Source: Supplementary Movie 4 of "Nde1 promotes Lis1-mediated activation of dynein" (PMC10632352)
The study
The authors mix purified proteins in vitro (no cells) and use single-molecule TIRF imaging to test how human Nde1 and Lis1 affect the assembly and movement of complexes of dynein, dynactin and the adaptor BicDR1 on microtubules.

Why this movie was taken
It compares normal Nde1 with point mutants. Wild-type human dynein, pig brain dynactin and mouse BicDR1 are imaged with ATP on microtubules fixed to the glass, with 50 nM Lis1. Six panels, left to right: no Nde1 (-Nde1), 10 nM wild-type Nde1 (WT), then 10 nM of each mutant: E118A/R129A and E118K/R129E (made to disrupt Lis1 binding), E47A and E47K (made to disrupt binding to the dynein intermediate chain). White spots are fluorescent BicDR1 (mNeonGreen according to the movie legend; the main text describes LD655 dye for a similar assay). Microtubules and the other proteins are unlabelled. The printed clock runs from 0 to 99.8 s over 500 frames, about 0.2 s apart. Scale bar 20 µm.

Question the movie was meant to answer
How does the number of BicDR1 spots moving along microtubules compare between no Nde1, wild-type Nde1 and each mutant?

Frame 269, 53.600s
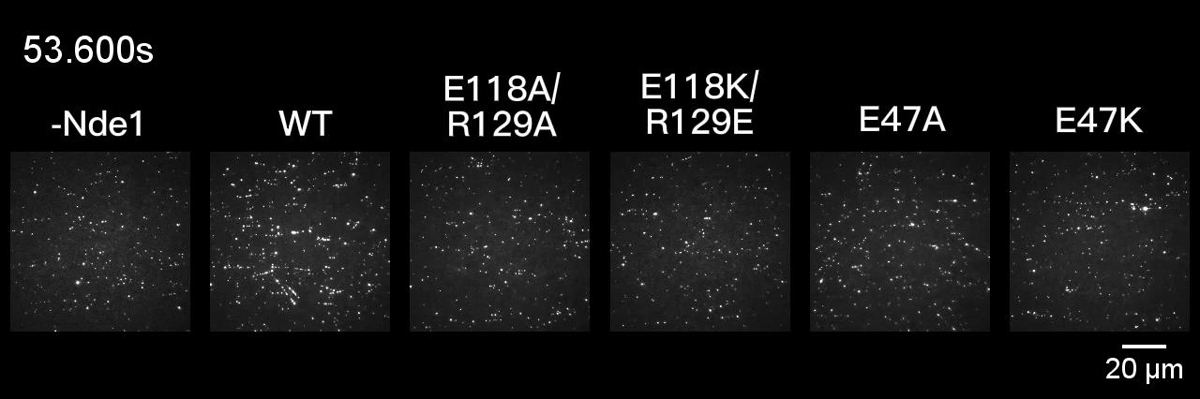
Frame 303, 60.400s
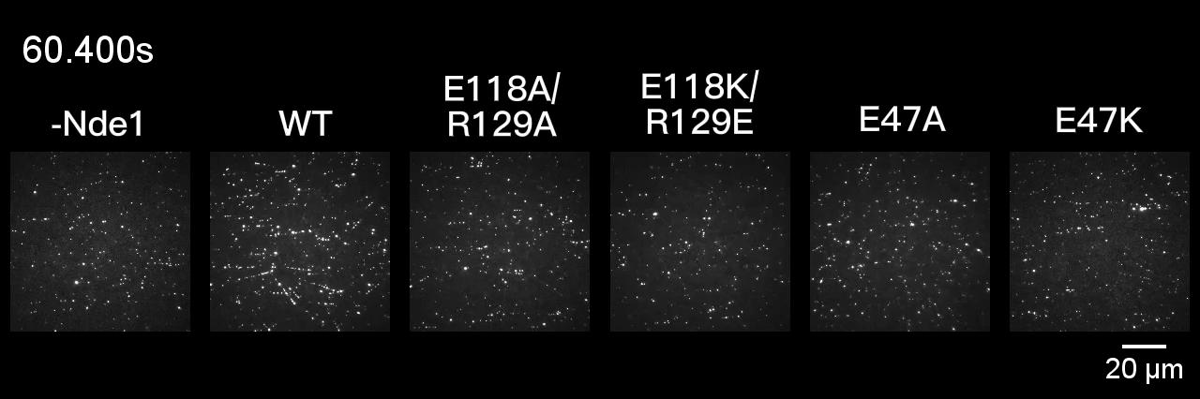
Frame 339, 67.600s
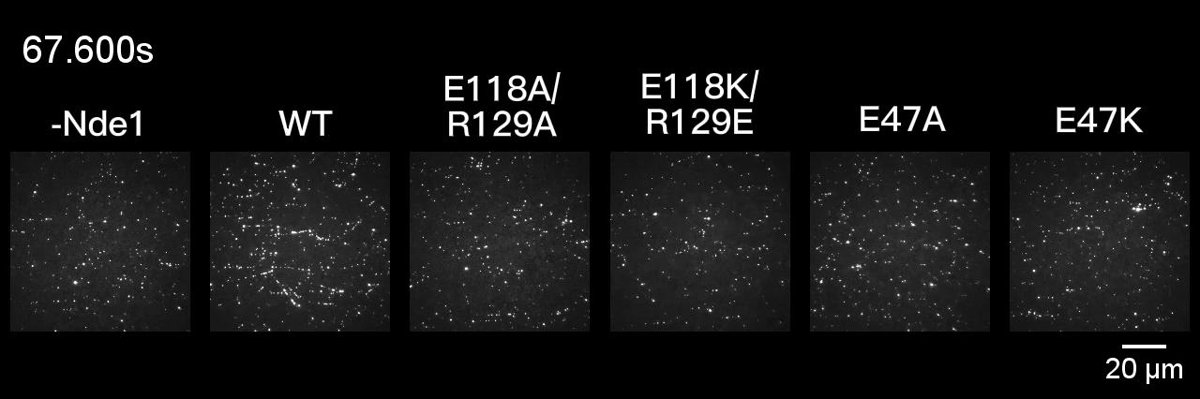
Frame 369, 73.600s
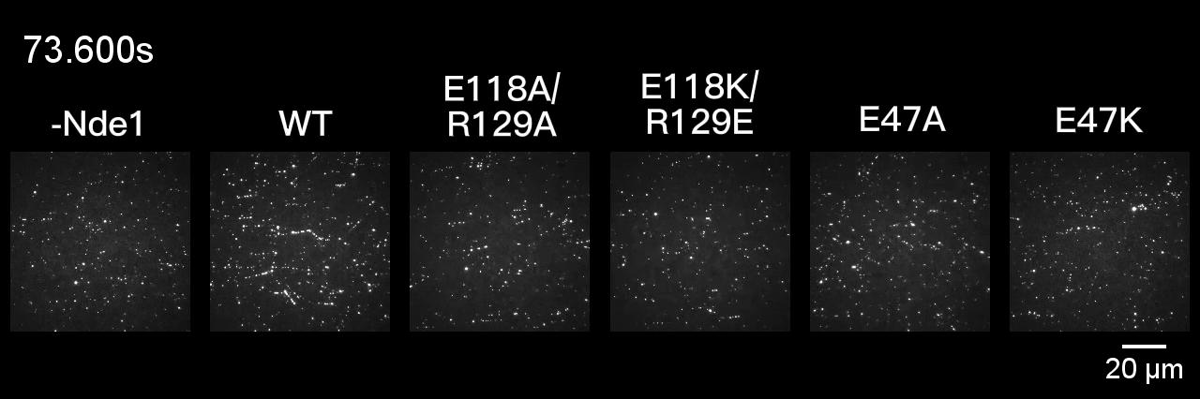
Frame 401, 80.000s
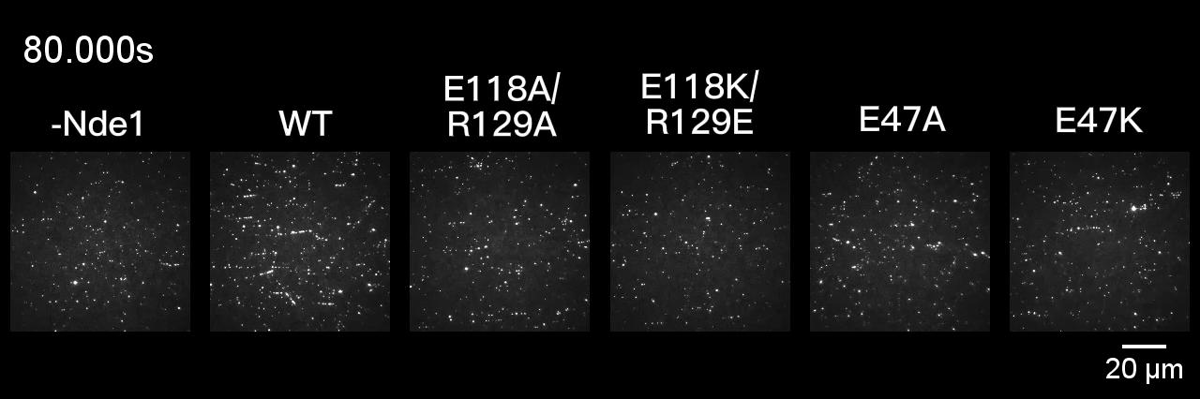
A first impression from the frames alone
A bright BicDR1 cluster core, still for 56 s, slides slowly for 4-5 µm and merges with its neighbour. Seen: the core holds its place until about 56 s, slides one way at about 0.3 µm/s while the neighbouring bright spot stays put, and the two have merged by about 75 s, leaving one dominant spot to the end. Inference: protein stuck to the glass would not do this, so the core is probably a group of complexes with some active dyneins, released when a tether or an opposing motor let go. Unlabelled alternative: a short microtubule carrying the cluster was itself moved by motors on the glass. The background explains neither the long latency nor the collective movement.

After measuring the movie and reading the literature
A stalled bright protein cluster resumes walking
In one test-tube movie a single, very bright clump of fluorescent motor-adaptor protein sat still for almost a minute, then crept 5 µm along its line in the same direction as the smaller spots there and joined a fixed spot; waiting and then running is common in this movie and is visible in the paper's own plots, and only the clump's brightness is unusual.

What cannot be tested comes first. Tubulin and dynein are dark, there is no no-ATP control, and there is one such event. What held the core, what freed it and how many motors it carries are unknown.

The event itself is real. The brightest object in the E47K field holds its place to within about a pixel until 56.6 s, then moves 5.2 µm left in 17 s at a mean of 0.28 µm/s, and stops at a neighbour that never moved. The neighbour's signal roughly doubles while the total is unchanged. Drift and repeated frames do not explain it. The core is saturated and at least 15 times the median spot.

On the core's own rows 8 of 8 directed segments go left, but only two small spots, the core and a remnant contribute. Spots on the line on both sides of the core stay fixed. Since dynein walks to the minus end, left is probably the minus end. Dynein on glass pushes microtubules plus end first, which would carry the core right, so gliding is unlikely. A short dark microtubule carried as cargo remains possible. Part of the signal stayed behind and itself moved left later, which fits a site that sheds material in steps.

Waiting and then running is ordinary here. I scored 119 automated candidates with panel names hidden: 43 were clear, in 6 of 6 panels (2, 5, 6, 5, 9 and 16 from -Nde1 to E47K). I had seen some of them before. It was also seen in one of two other movies opened; the other showed only slow creep. About 40% of directed segments in each panel are as slow as this core.

One count went against my first draft. E47K has 16 of the 43 events, more than expected from its number of moving tracks (odds ratio 2.8, p 0.004; six-panel p 0.036). This is post hoc and rests on one field per condition, so I claim no mutant effect, but I no longer say that there is no sign of one.

The source paper plots the same kind of behaviour without comment. Supplementary Fig. 5b shows a bright static trace bending into a minus-end run, and Fig. 4i,k shows static complexes starting to move. The E47K kymograph in Supplementary Fig. 6f has no cluster slide. Static complexes and pauses have been published for such assays since 2014. I therefore rate this a new case of a known kind, unusual only in size and length of wait, with n = 1. Repeat fields of E47K with labelled, polarity-marked microtubules would test both open points.

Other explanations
(a) The underlying microtubule was moved by glass-bound dynein: about 3%. Gliding by dynein is plus-end leading (PMC4158905), so this one would go right, if the left side is the minus end; spots on the line stayed fixed and microtubules were biotin-anchored. (b) A short unlabelled microtubule carrying the protein was hauled left as cargo: about 10%, not testable here; the spot stays compact and leaves a remnant that moves later on its own, which argues weakly against it. (c) Tug-of-war with the opposite-direction line above, ended by release: about 5%; the line exists, no link to the core at onset was seen, and 5 px separation is large. (d) Drift, splice, display: <1%. (e) Diffusing or desorbing aggregate: about 1%. (f) The E47K condition makes stalled particles start late more often. This went against my first draft: 16 clear events in E47K against 27 in the other five panels together (2, 5, 6, 5, 9), relative to tracks moving >2 µm (100 vs 465): odds ratio 2.8, Fisher p 0.004; six-panel p 0.036. Core and remnant are 2 of the 16. It is one field per condition, post hoc, scored by one observer who had seen some of these kymographs earlier, and the crowded WT panel is hard to score. So not excluded, not shown.

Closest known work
Nearest: the source paper itself, PMC10632352 (opened), Supplementary Fig. 5b and Fig. 4i,k. PMC4158905 (opened in passages): static, diffusive and processive dynein-dynactin-BICD2N, runs ended by pauses, 20% of runs with several speeds, gliding plus-end leading; single complexes, other adaptor. PMC5413349 (opened in passages): static complexes with LIS1, pauses including at minus ends; no bright cluster. PMC11812572 (opened in passages): dynein/dynactin/NuMA carries microtubule minus ends as cargo; relevant to rival (b). Abstracts only: PMC10662051 (vesicles with dynein and kinesin-3 show pauses and runs), PMC6056234 and PMC6056235 (RNPs). What is left as new: only the very large particle and its one-minute wait, n = 1.

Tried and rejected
Drift and repeated frames. Onset triggered by an arriving walker: the first was still about 10 px away. Gliding: wrong direction, fixed spots. Brightness sets speed: Spearman -0.06 (p 0.21) in E47K; -0.20 (p 2e-5) in WT, -0.12 (p 0.046) in E118K/R129E, -0.10 (p 0.04) in E47A, ns in the rest: weak slowing of brighter spots in three panels, not a general rule. First automated candidate list (52 entries with core counted once or twice) proved unreliable by eye: in WT I saw no clear case, but the second, stricter list gave 5 in WT, so counts depend on the detector. Bright (>1000) clear events: 11, in 5 of 6 panels, none in -Nde1; my first draft's statement that bright ones occur in -Nde1 is withdrawn. Movie 2 x 1024 shows a slow run but no pause. Failed scripts: checks. Several panels of Movies 1 and 2 were not tracked, and no hidden-label count was done there.

